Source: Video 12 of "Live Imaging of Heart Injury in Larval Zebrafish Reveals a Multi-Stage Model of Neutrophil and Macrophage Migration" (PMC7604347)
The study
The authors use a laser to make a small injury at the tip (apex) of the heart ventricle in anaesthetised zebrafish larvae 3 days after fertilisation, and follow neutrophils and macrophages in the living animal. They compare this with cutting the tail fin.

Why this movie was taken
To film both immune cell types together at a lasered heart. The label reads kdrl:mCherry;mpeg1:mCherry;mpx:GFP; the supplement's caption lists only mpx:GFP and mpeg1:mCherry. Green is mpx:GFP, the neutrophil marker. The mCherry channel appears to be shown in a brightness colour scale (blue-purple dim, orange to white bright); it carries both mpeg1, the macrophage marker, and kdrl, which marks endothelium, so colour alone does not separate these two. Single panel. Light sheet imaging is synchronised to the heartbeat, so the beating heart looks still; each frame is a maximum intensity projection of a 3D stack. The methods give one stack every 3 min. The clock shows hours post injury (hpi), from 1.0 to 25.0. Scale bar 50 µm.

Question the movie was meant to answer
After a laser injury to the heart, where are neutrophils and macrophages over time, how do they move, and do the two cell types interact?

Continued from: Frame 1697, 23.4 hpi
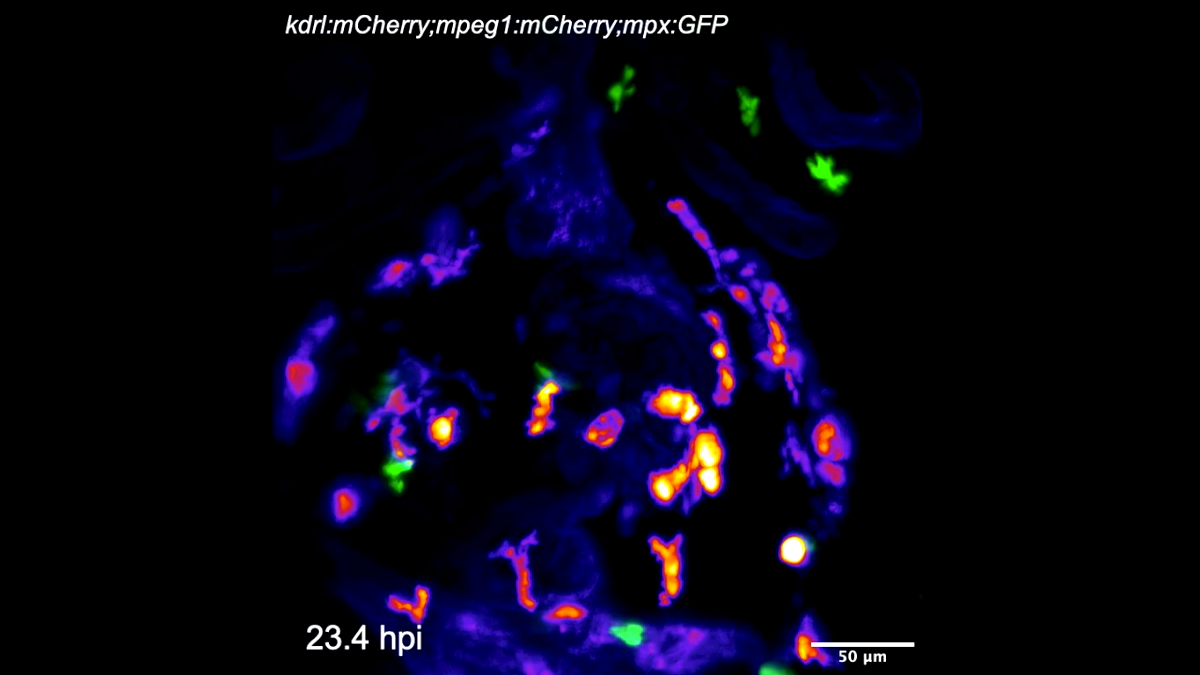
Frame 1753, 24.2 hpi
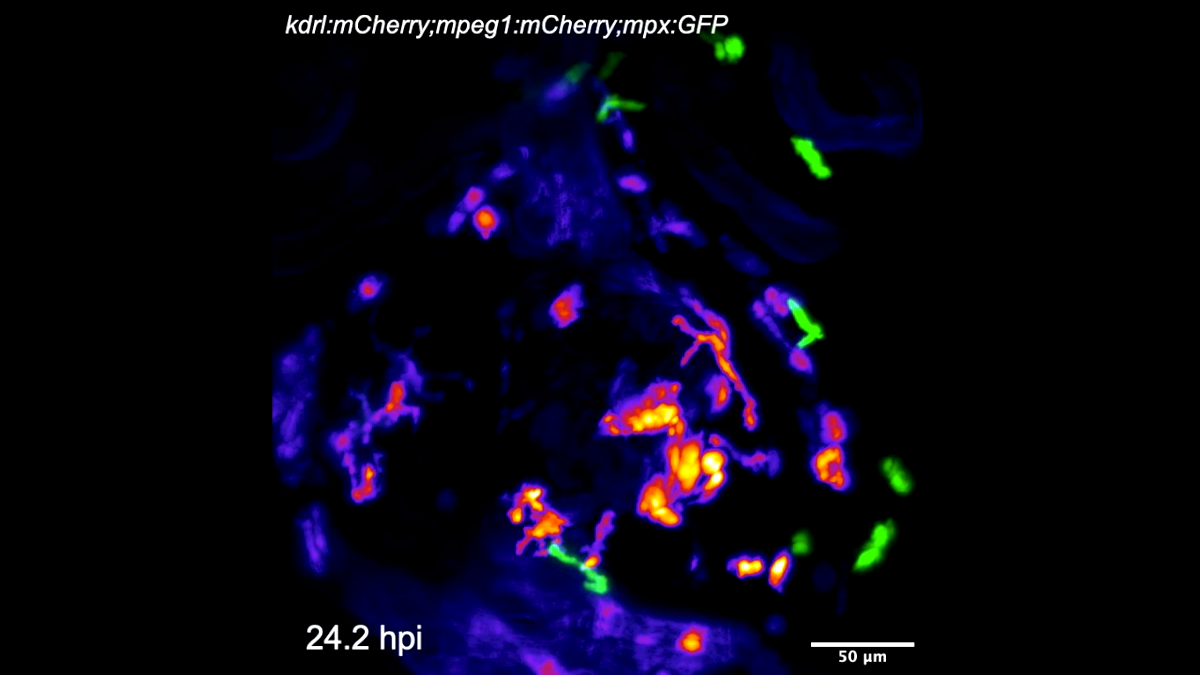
The apical macrophages keep a tight core while neighbours join and leave. A mid-ventricle macrophage had merged with it by 23.6 hours, and by 24.2 the core is packed again, with long branched cells along the outer wall. The macrophage beneath the apex parted into two at 23.5, so it was probably two overlapping cells: the upper one rose and joined the core by 23.8, while the lower one reached the yolk surface. Another crawled about 45 µm toward the yolk at roughly 1.4 µm/min and probably joined the macrophage at the ventricle's base.

At that base, a neutrophil from the yolk border overlapped the macrophage by 23.8, then stretched along it and now bridges two macrophages, a contact of over 20 minutes without displacement. The mid-ventricle neutrophil instead left its macrophage and probably crossed the ventricle to pericardial macrophages at about 5 µm/min, bypassing the wound. The rounded macrophage with the neutrophil rim became two-lobed at 23.5 and is now two bodies. A dim neutrophil signal separate from them appeared beside them at 23.8 and persists, so the earlier neutrophil was more likely hidden behind the macrophage than taken up, although a second neutrophil is possible.

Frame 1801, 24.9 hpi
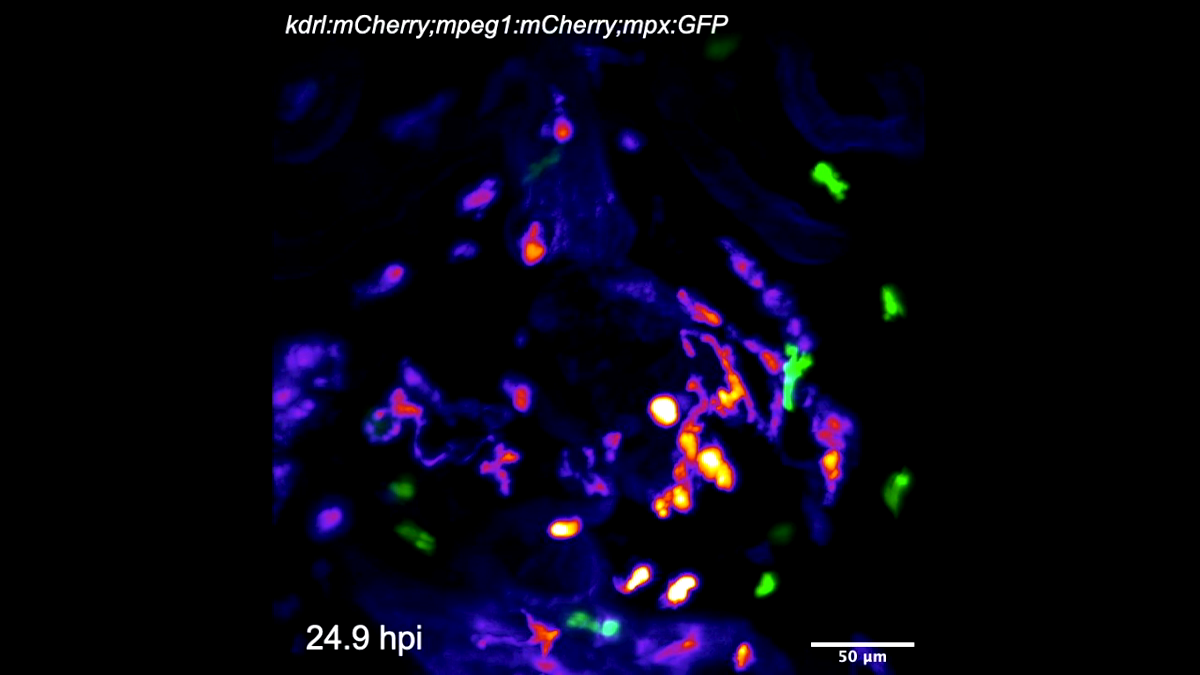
The apical macrophages are opening again, shedding a cell while the rest stay on the wall. The lobe over the ventricle rounded up, separated from the core by 24.5 hours and now sits alone, intensely bright; the others form a thin chain that meets branched cells on the outer wall. Rounding fits lost adhesion, perhaps with debris aboard. The four spaced bodies over the ventricle at 24.5, and the changing ones near the yolk, are probably swaying macrophages.

No neutrophil overlaps this group. The basal neutrophil moved to the yolk border; a macrophage crawled after it at roughly 2 µm/min, overlapped it at 24.5 to 24.6, and the pair then parted. Another neutrophil overlapped a pericardial macrophage from 24.5 to 24.7, then probably crawled about 45 µm along the lining to others. Beside the atrial macrophage, an mCherry process curled into a loop that was empty until 24.8, and faint neutrophil signal now lies inside it: another engulfment candidate, but a cell passing behind the loop in projection would look the same.

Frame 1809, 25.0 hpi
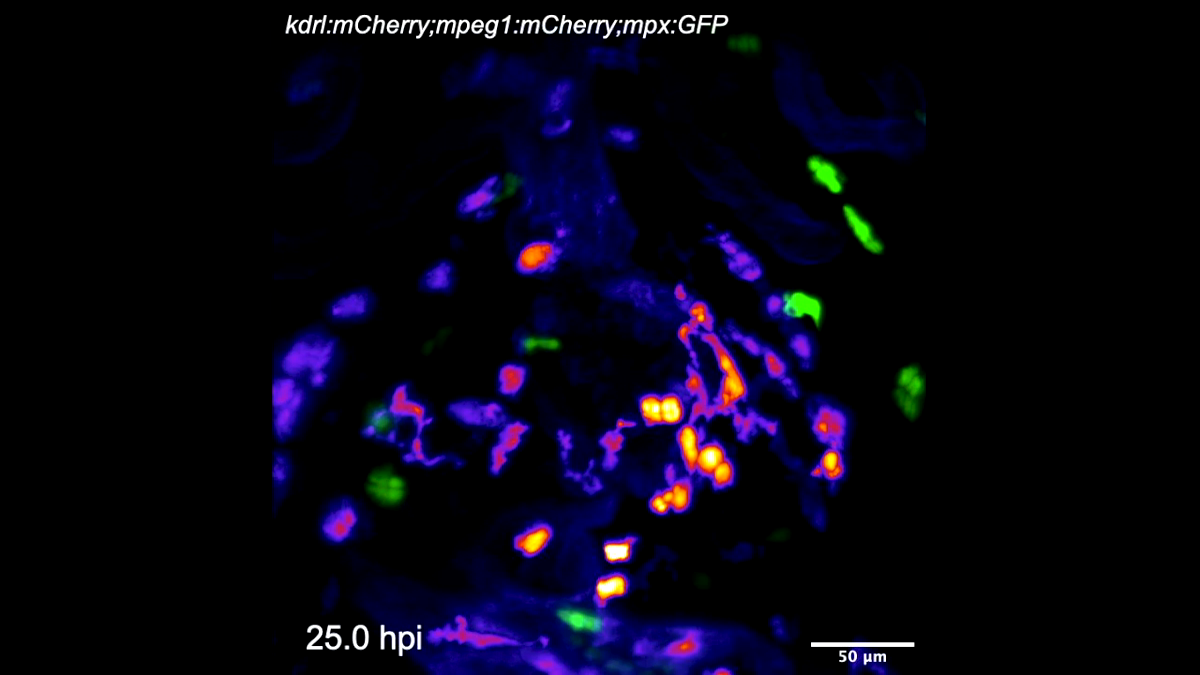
The macrophages end the movie holding the apical wall as an open group. The core has divided into smaller rounded clumps, while branched cells still line the outer wall. The detached macrophage over the ventricle stayed in place but became two-lobed within minutes; division or a swaying cell sampled twice could explain this. Two bright bodies near the yolk jumped up to about 35 µm, again fitting fluid motion.

Neutrophils are still crawling at 25.0 hours, and none overlaps the wound. One left macrophages on the outer pericardial lining, moved about 35 µm at roughly 6 µm/min and now borders another. A fainter one moved along the outflow tract to the edge of a macrophage. Near the atrium, the mCherry ring is no longer complete and neutrophil signal reaches its edge, which weakens my engulfment suggestion.

Overall, macrophages are retained at the wound with turnover, whereas neutrophils visit briefly and meet macrophages serially, mostly elsewhere, without consistent repulsion.

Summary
Macrophages keep occupying the injured heart while individual cells come and go; neutrophils patrol and pass through. At 1.0 hpi a bright, branched probable macrophage already lay near the apex, while neutrophils lay outside it. The early occupant left within half an hour, roaming macrophages visited in turn, and from about 7 hpi they concentrated at the wound, forming a sustained cluster by 12.0. The cluster then loosened and repacked repeatedly (open at 15.3 and 17.4, dense at 18.7 and 20.0, open at 25.0). Turnover is visible: macrophages came in along the ventricular wall (10.1–10.5) and from the yolk side (13.9–14.7), and one left at 18.9–19.4. Adhesion and debris uptake probably retain these cells but are not visible here; elsewhere, macrophages at this lesion internalise myocardial debris (PMC9616726). Macrophages crawled at about 1–2.5 µm/min; neutrophils generally faster, about 3–7 µm/min. Other cells jumped or appeared as beaded rows, probably moved by pericardial fluid or, for rounded neutrophils over the chambers, blood. Macrophages also became more numerous over the ventricle and pericardial lining, though their source is mostly unseen.

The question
Partly answered. Location and movement are fairly clear: macrophages hold the apex from about 8.8 hpi with turnover, whereas neutrophils visit in spells. Neutrophil signal lay within 35 µm of the apex in about 30% of stacks from 2 to 8.5 hpi, 4% from 8.5 to 13.6, 70% from 13.6 to 16.3 and 13% afterwards, without lasting accumulation. This larva may be unusual: in a companion movie neutrophils stayed at the apex in nearly every stack from 2 to 11 hpi, and in another macrophages were dense on the ventricle by 2.7–4.4 hpi. Other work reports a neutrophil peak at 6 hpi and resolution by 48 (PMC8601713). Interaction is suggestive: neutrophils border or overlap macrophages serially, mostly away from the wound, from minutes to about 25 minutes (1.5–1.7, 16.7–17.1, 19.2–19.4, 22.8–23.2, 23.8–24.2). Either cell may arrive or leave first, so I saw no consistent repulsion. Projection cannot prove contact, and signalling or engulfment remains unproven; one neutrophil fading at a macrophage's edge at 23.2 was followed by separate neutrophil signal at 23.8. Shared mCherry makes some macrophage identities probable. Recruitment before 1.0 hpi was not filmed, and there is no uninjured heart in this movie to isolate the injury's effect.

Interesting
First, the gap between apex and yolk widens early, from about 32 µm at 1.0 hpi to about 60 by 5.5 and 75 by 8.3, as the apex draws back and the yolk surface recedes. Pericardial swelling, shrinkage of the injured apex, yolk absorption or altered posture could explain it. I am fairly sure of the widening, unsure of the cause. Measure pericardial volume in injured, uninjured and unimaged siblings.

Second, apical macrophages are often rounder and brighter than the dim, branched ones along the pericardial lining (15.3, 25.0). They may be debris-laden or a different activation state; stacked cells could also look bright. Confidence is moderate for the contrast, low for meaning. Label cardiomyocyte debris and use a tnfa reporter.

Third, some macrophages may be loosely tethered or afloat in pericardial fluid (20.4–20.7), and the late neutrophil spell at 13.9–15.4 consists largely of similar beaded loops, offering a route between yolk and heart besides crawling. Confidence is moderate, since imperfect heartbeat synchronisation could create similar beading. Use fast single-plane imaging with tracer beads, then briefly stop the heart.

